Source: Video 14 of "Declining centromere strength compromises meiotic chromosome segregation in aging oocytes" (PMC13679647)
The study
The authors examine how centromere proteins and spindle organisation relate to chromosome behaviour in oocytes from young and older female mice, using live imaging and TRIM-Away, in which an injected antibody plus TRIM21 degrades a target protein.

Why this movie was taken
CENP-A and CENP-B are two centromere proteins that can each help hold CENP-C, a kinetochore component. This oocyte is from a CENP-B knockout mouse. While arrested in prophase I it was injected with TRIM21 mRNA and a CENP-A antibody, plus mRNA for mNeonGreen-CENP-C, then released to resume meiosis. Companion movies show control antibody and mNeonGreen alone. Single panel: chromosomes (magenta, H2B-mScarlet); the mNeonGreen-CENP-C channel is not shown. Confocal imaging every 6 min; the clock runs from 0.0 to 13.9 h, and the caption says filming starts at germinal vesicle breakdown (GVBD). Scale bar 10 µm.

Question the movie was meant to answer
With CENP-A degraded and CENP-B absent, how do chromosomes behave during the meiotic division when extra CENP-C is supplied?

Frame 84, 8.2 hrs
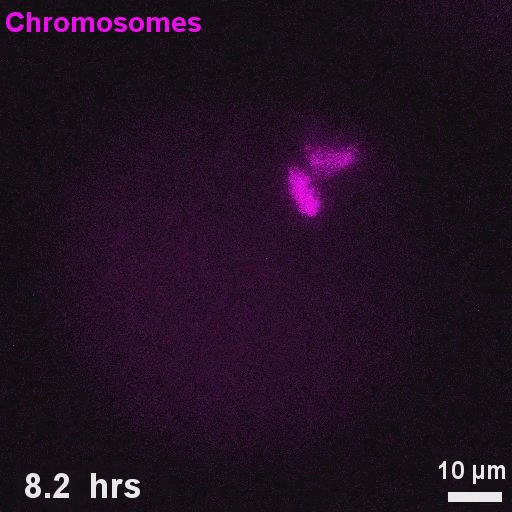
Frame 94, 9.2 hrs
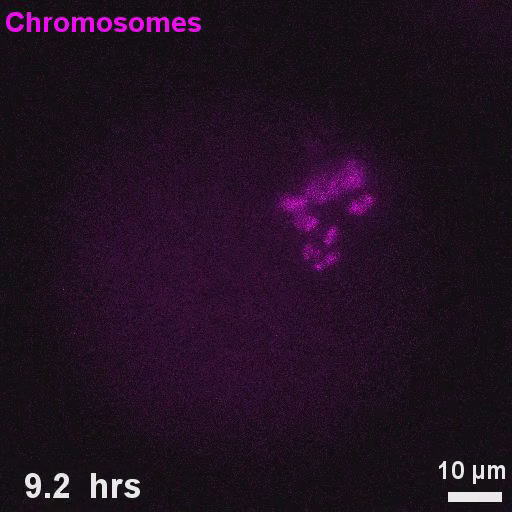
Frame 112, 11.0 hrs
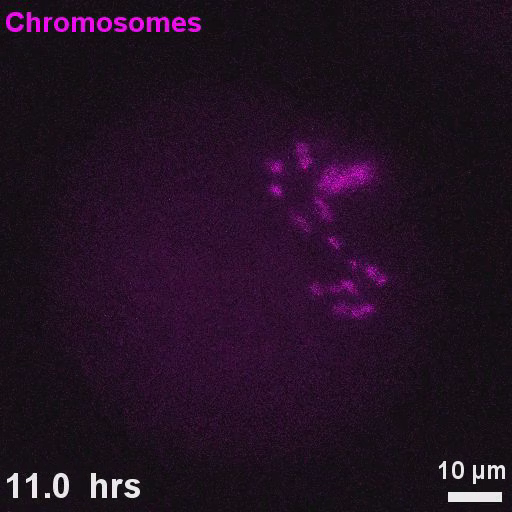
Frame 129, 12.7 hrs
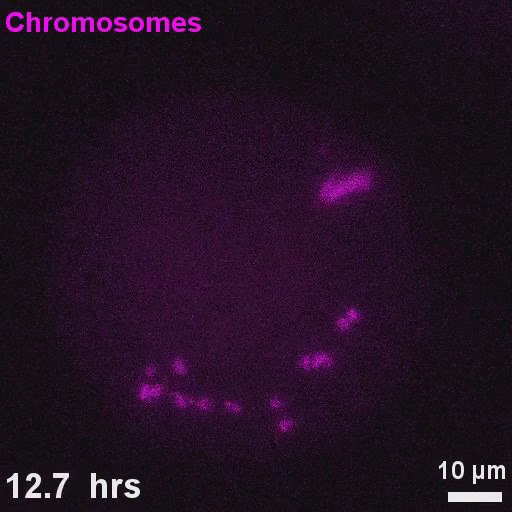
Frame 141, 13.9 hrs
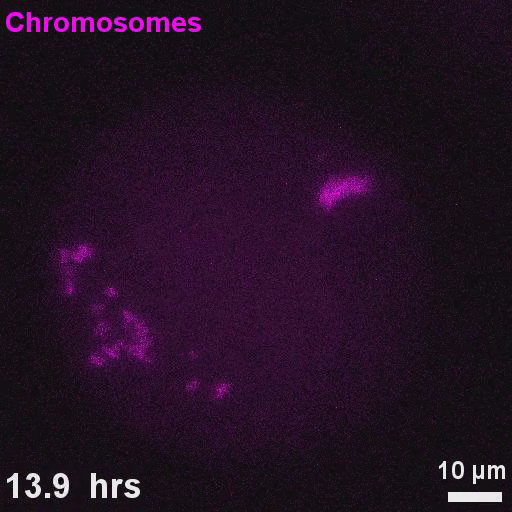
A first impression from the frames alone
The meiosis II chromosome population travels roughly half-way round the cell, one end first, leaving the probable polar body behind. At 11.1 h one end of the population lies beside the cortical bar. The other end then leads along the periphery and the trailing group leaves the bar by about 11.9 h. By 13.9 h the chromosomes are on the opposite side of the oocyte, while the bar has scarcely moved or turned. A meiosis II spindle normally stays anchored beneath an actin cap near the polar body. Poor chromosome clustering could weaken the Ran-GTP-driven cap and release the array, or uneven actin flow could push it. Rotation of the oocyte beneath a polar body held by the zona is also possible.

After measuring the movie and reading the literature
Egg chromosomes travel half-way round the cell
In one mouse egg with weakened centromeres, the second-division chromosomes moved along the edge of the egg to the side opposite the probable polar body while the egg's interior hardly turned; two of three similar eggs also moved far.

What could not be tested comes first. There is one egg per condition, no actin, no microtubules in this movie, and rotation was tested only here. The cause is therefore open.

A mouse egg in metaphase II normally keeps its spindle at the periphery, held by chromatin, Ran, Cdc42 and actin. In this CENP-A-depleted, CENP-B-null egg the chromosomes leave the compact bar beside which they began. From 11.1 to 13.9 h their mean position changes from 21° to 198° away from it, one end leading, in the outer part of the projected cell. The bar moves 2.3 µm (frames). A last straggler leaves by about 12.3 h, later than first described. The bar is probably the polar body, but it projects inside the outline, and the two chromosome masses touched after anaphase I.

Did the whole egg turn? Faint cytoplasmic H2B texture served as a fiducial. With chromosomes masked, the method recovered an imposed 35° turn. In the real interval the cytoplasm turned 4-23°, in the same direction as the chromosomes but far less than 177°. So the array moved through a nearly stationary cell.

Large moves, over 120°, occurred in 3 of 4 eggs opened that had CENP-A TRIM-Away and scattered meiosis II chromosomes: this one, Video 13 and Video 4. Video 4 shows a long bipolar spindle going end-first round the edge to about 145° from the polar body within two hours. The exception is Video 6: equally long spindle, scattered chromosomes, an 84° swing, no escape. In Video 13 the array finally moves inward in projection, so the path is not always peripheral. The two eggs with compact chromosomes, a control (Video 12) and one CENP-A-depleted egg given CENP-C (Video 10), stayed put. Three of four against none of two does not establish a difference, and ordinary drift in culture remains likely enough to matter.

The best reading is that a long meiosis II spindle slides along the egg's edge. A spindle in this movie is inferred from Video 4. A spread Ran signal, uneven actin flow or a pushing pole could each move it; none was measured.

The source paper uses this experiment for meiosis I alignment and lagging (Fig. 5 legend); the text searched does not mention this movement. No figure images were available. The nearest opened paper reports human spindles far from the polar body, more so with age, as snapshots. What remains new is the live journey through nearly still cytoplasm, within the open papers searched.

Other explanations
1. Whole-egg rotation under a fixed polar body. Test run in this movie and negative: 4-23° against 177°. It can explain up to about an eighth here. Likelihood 5% here; untested in V4 and V13, where it stays open.
2. Polar body sliding. The bar moves 2.3 µm here: 3%. In V4 the polar body also shifts somewhat and may contribute.
3. Ordinary in vitro spindle drift unrelated to CENP-A. For: only 2 eggs with compact chromosomes were opened; human spindles lie 0-180° from the polar body. Against: neither of those 2 moved far. Not excluded: 45%.
4. Weak or spread Ran-GTP/actin cap. For: cortical position depends on chromatin-Ran-Cdc42. Against: V6; array stays peripheral here. No actin imaged, untested: 30% as contributor.
5. Long spindle pushing itself along. For: V4 is long and end-first. Against: V6 is equally long and stays. Untested: 30% as contributor.
6. Display or tracking artefact. Continuous over 29 frames: 1%.

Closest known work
Nearest: PMC11645447 (opened by keyword): human meiosis II spindles lie 0-180° from the polar body, farther with age. Same: end position. Differs: single static readings, with maturation and denudation among causes. What is left as new: the live travel, through nearly still cytoplasm, in a CENP-A-depleted mouse egg.
PMC8448345 (opened by keyword): metaphase II spindle actively kept off-centre and parallel to cortex by chromatin/Ran, Cdc42 and actin. Same: cortical position. Differs: its subject is anaphase II rotation.
PMC13336412 (opened by keyword): Mis12 loss gives scattered chromosomes, long meiosis I spindles and abnormal meiosis II. Differs: no cortical travel in passages read.
PMC7253481 (opened by keyword): Ndc80-deleted oocytes make bipolar meiosis II spindles. Differs: no position result in passages read.
PMC3690527, PMC2664963, PMC3179692: openings only. The classical Arp2/3 streaming paper was not found in the open search and was not checked.

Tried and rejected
First segmentation included the scale bar, a second crashed; a check is used. First texture correlation was contaminated by chromosomes and discarded. Long-lag masked correlations (20-28 frames) are weak (r 0.14-0.28) with best shifts 0 to -21°, and one 10-frame window gave -12°; none approaches the chromosome motion. Rejected: whole-egg rotation in this movie; a rule that scattering always causes escape (V6); a claim that CENP-C rescues spindle position (V10 differs in genotype and is one egg; dropped). Angles in V10, V4 and V6 use approximate cell centres because cytoplasm is dim; V10 scatters between -72° and -96°.

